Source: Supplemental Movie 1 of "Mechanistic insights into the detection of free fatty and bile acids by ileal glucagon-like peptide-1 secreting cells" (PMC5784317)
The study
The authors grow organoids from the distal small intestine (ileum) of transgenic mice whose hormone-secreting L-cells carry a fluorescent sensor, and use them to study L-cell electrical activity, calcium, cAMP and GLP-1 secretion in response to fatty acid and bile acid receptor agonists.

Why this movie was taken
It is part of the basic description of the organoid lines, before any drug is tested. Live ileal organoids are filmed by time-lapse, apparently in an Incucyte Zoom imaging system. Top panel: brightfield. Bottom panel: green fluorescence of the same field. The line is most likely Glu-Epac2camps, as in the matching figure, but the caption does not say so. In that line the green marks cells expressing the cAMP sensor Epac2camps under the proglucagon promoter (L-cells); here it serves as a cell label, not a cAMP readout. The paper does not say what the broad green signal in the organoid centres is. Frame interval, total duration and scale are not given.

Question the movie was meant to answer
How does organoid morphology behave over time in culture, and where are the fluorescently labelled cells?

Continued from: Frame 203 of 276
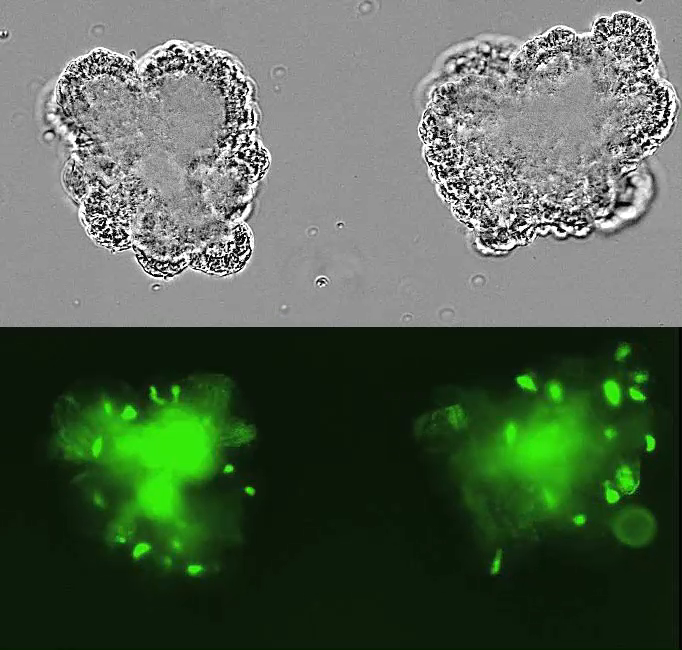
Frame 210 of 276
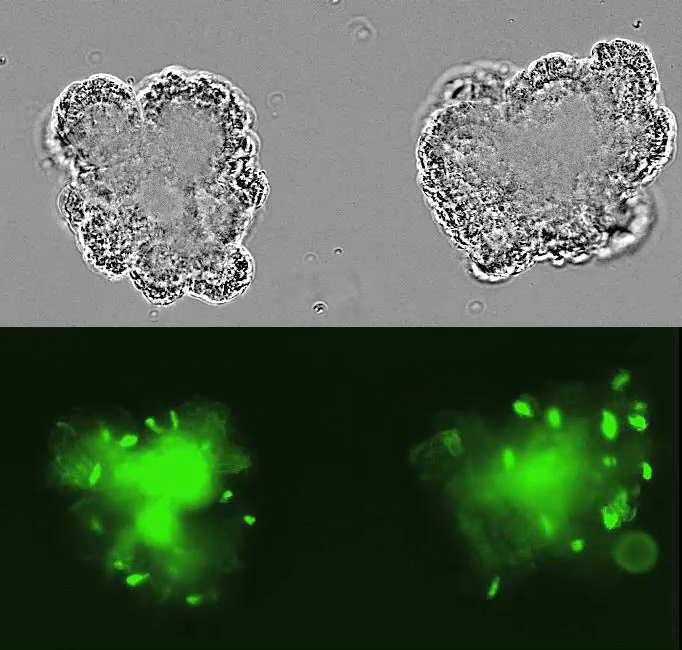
The right-hand outer wall brings two L-cells together: the club-shaped one and the mottled patch beside it, separate until now, overlap in a single mottled body. Wall bending or a turn in viewing angle probably superimposes them, since neither needs to have changed identity. Outline area barely changes over this one time point, and the organoids move with the surrounding specks in a field shift.

In the left-hand upper wall, the kinked L-cell now shows a rounded outer head with a stalk slanting toward the lumen, while its neighbour has become a plain thin rod. Both fit a basal body with a narrow apical end, seen at different angles. The lower-lobe L-cell stretches to a point. Two faint spots near it dim and the L-cell in the tip bulge shrinks and weakens, probably as that part of the wall leaves the plane, though loss of reporter cannot be excluded.

On the right, the upper-wall L-cell is a compact body that still tapers to a short narrow end on the same side, which fits a fixed cell polarity better than a separate process. The left-hand upper-left bud shows clearer spoke-like texture, fitting columnar cells arranged around a lumen. The luminal signal stays contained.

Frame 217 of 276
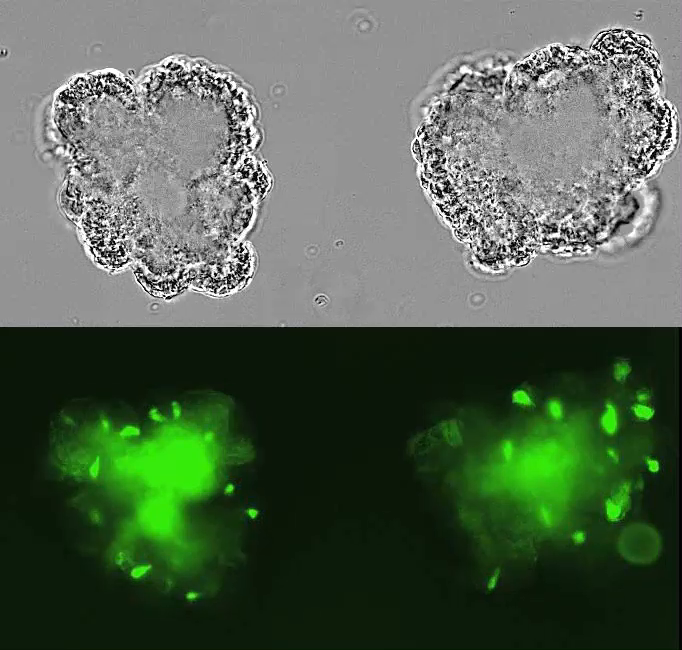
The L-cells stay embedded in walls that flex and slowly enlarge, with no clear gain or loss; outline area rises about 3% (left) and 2% (right) over two time points. The field shifts and then moves partly back. The background specks soften and the large disc widens only at the second time point, so outlines that changed at the first are not explained by the same refocusing and probably reflect bending or tilting.

In the left-hand upper wall, the L-cell with the stalk shortens into a bent, lumpy body and its rod-like neighbour becomes stubbier, while one in the upper left bud tapers from an oval to a pointed teardrop. On the right, the upper-wall L-cell broadens as a wedge and keeps its narrow end on the same side, and the outermost one turns compact. That constant direction fits an obliquely viewed apical end better than a process extended and withdrawn. The two overlapping L-cells in the outer wall remain one mottled body.

The right-hand upper outer lobe now looks rounder and the neighbouring lobe's edge is clearer. Continued growth or luminal filling could contribute, as could focus. The luminal signal stays contained.

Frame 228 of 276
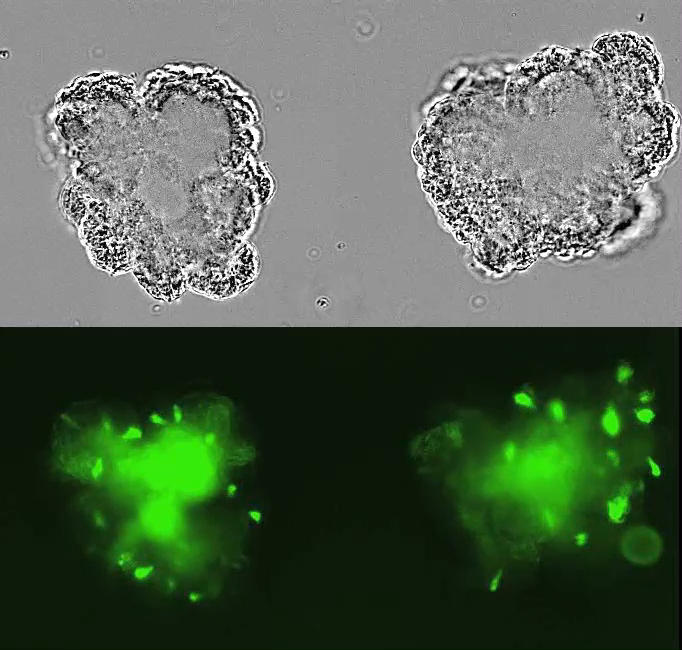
The left-hand organoid now shows its wall and lumen more clearly, with no measurable growth over the one new time point in this interval. The background specks sharpen and the large defocused disc tightens, so a new focal level is likelier than remodelling. The main upper lobe resolves into a granular, scalloped epithelial band around a smooth interior, and the fold separating it from the upper left bud sharpens. The two-part central signal lies over this smooth region and the one below it, which strengthens the case for luminal material, perhaps in connected chambers.

The outermost right-hand L-cell goes from compact to a slanted spindle, and the teardrop-shaped L-cell in the upper left bud loses its point. Both stay in the wall, so tilting or a new optical section fits better than active shape change.

The right-hand lowest bud again looks flatter, with a pointed corner, as it did once before and then recovered, so true unfolding remains doubtful.

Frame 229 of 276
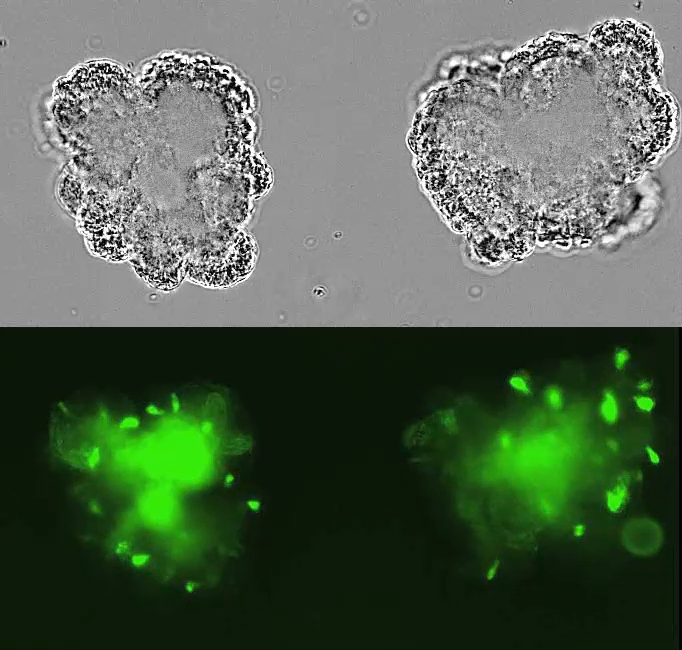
The epithelium holds its plan over this one time point while the right-hand organoid gains a little more outline, about 3% in area, and the left-hand one almost none. Both organoids move together with the surrounding specks, a field shift; the specks and the large defocused disc look just as they did, so there is no sign of refocusing. The established L-cells keep their places in the wall and nearly the same outlines. The small differences, such as the L-cell in the left-hand outer side bud looking flatter and the mottled body in the right-hand outer wall slightly longer, fit cells tilting as the wall flexes.

The buds are easier to read. The right-hand lowest bud, which had looked like a pointed corner, is again a rounded lobe with a notch beside it. Its margin can be followed throughout, so the crypt-like bud has persisted and its flattening was probably a matter of view. On the left, the notch between the side bud and the lower bud is also clearer, again arguing against fusion. The luminal signal stays contained.

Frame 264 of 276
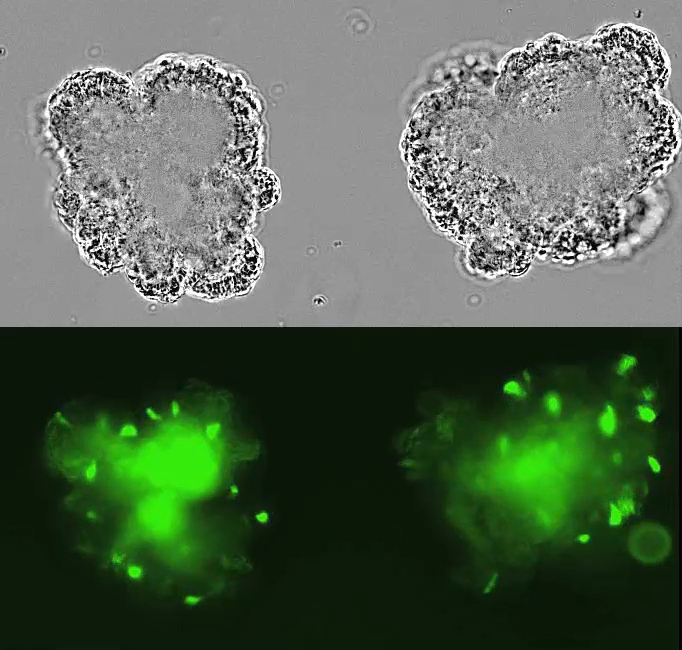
Both organoids go on growing, each gaining at least 7% in outline area over five new time points, a continuation of their slow, steady enlargement. The left-hand smooth interior extends more clearly into the upper left lobe. Cell addition in the crypt-like buds and luminal filling could both contribute. The left-hand outer side bud rounds up onto a narrower neck with its bright L-cell inside, completing a sequence from shallow bulge to dome to necked bud, as expected of a forming crypt. The right-hand lowest bud becomes fuller, which further supports its persistence.

In the right-hand outer wall, the mottled body separates again into a compact bright L-cell and a streaked neighbour. These match the club-shaped L-cell and the diffuse patch that were distinct before they overlapped, so they are most simply two cells moved apart or seen from a new angle; no division is needed to explain them. A faint sliver also appears beside the wedge-shaped upper-wall L-cell, with a dark gap between them. It is probably a second, narrow L-cell entering focus, though a process or early proglucagon expression remains possible. The luminal signal stays contained.

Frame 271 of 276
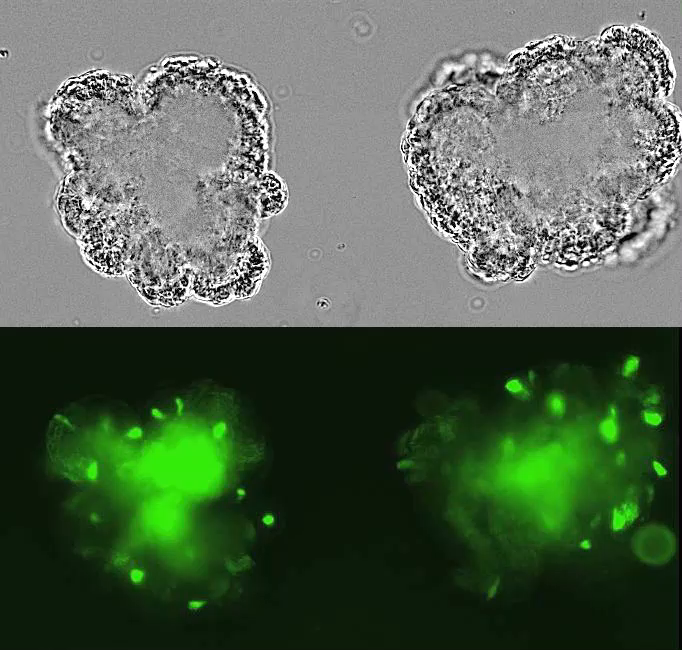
The epithelium keeps its lobed plan and its L-cells stay seated in the wall, while both outlines spread by a further 3% or so in area over two time points. The organoids move together with the surrounding specks, a field shift, and neither the specks nor the large disc suggest much refocusing, so the changes in L-cell outline probably reflect flexing and tilting walls.

In the right-hand outer wall, the compact L-cell and its streaked neighbour run closer together again into one mottled body. They have now joined and separated before, so overlap of two L-cells remains the simplest reading. Higher in that organoid, an elongated L-cell keeps its rounded body with a narrow tip pointing away from the lumen; the tip's persistence favours a stable feature, either a basal process or an obliquely viewed cell end.

The faint sliver beside the upper-wall L-cell persists, still separated by a gap, modestly supporting a second narrow cell. A weak streak at the inner side wall condenses, probably another L-cell nearing focus. On the left, the L-cell in the necked side bud rounds up, probably through tilting. The luminal signal stays contained.

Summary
Ileal organoids are closed epithelial sacs. In comparable cultures, stem cells in crypt-like buds supply absorptive and secretory cells, including rare L-cells, while old cells are shed into the lumen. Here both organoids started with buds (frame 1) and grew steadily to the end, in outline area about 2.2-fold on the left and at least 3.3-fold on the right, where the field edge finally cuts it off (frame 271). Growth did not pause late, although focus and wall flexing dominate what catches the eye. The left-hand organoid subdivided: bulges at its lower pole separated between frames 55 and 167, and its outer wall went from shallow bulge (121) to dome (133–145) to necked bud (from 241). The right-hand organoid broadened its early side bud into the body (frames 85–101) and became a smoother, wider sac that kept one small lowest bud. L-cells stayed in the wall while their outlines bent, tilted or rounded. Each exposure is held for six frames, so there are only 46 time points and their sudden steps say nothing about speed. Mouse organoid crypt cells take more than about 12 hours to divide (PMC9708068), so growth this large probably took a day or more.

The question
The movie answers partly. It shows the morphology clearly at a coarse level: the organoids enlarge, stay closed and lobed, and continue budding on the left while smoothing on the right (frames 1, 101, 167, 271). It also shows that discrete labelled cells, L-cells if this is the Epac2camps line, are a sparse minority set singly or in small groups in the epithelium, in both buds and main body (frames 101, 210, 271). Visible labelled spots rise from roughly ten to twenty-five by about frame 100, then level off while the tissue keeps growing. That is not a cell count, because single-plane widefield imaging hides, splits and merges cells: two in the right-hand outer wall are separate at frame 199, overlap at 205 and part again by 241. The broad central signal is probably luminal debris, but its source is not established.

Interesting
First, the left-hand side bud probably gained a new L-cell. The bulge came first; a dim spot appeared inside it at frame 157 and brightened at every time point until frame 199, even while focus softened and recovered, and then sat in the necked bud. An L-cell may differentiate as a crypt forms. I am fairly sure of the order in this plane, less sure that the rise is expression rather than slow movement into focus. Confocal time-lapse with Lgr5 and Neurog3 reporters would test this.

Second, the two organoids take different routes: one keeps budding, the other widens into a smooth sac. Early luminal inflation impairs later crypt budding in mouse organoids (PMC11999871), so faster filling on the right could explain it. This is a guess from two organoids; measuring lumen volume in three dimensions, or blocking fluid secretion through CFTR, would help.

Third, the central signal behaves differently in each. On the left its bright core grows by about 60% in area; on the right the core shrinks by half while dimmer signal spreads. Left-hand debris may be accumulating while right-hand contents are diluted, dispersed or carried out of focus. Confidence is low because the signal is saturated and defocused. Unlabelled organoids, a death dye and unsaturated confocal imaging could separate these.

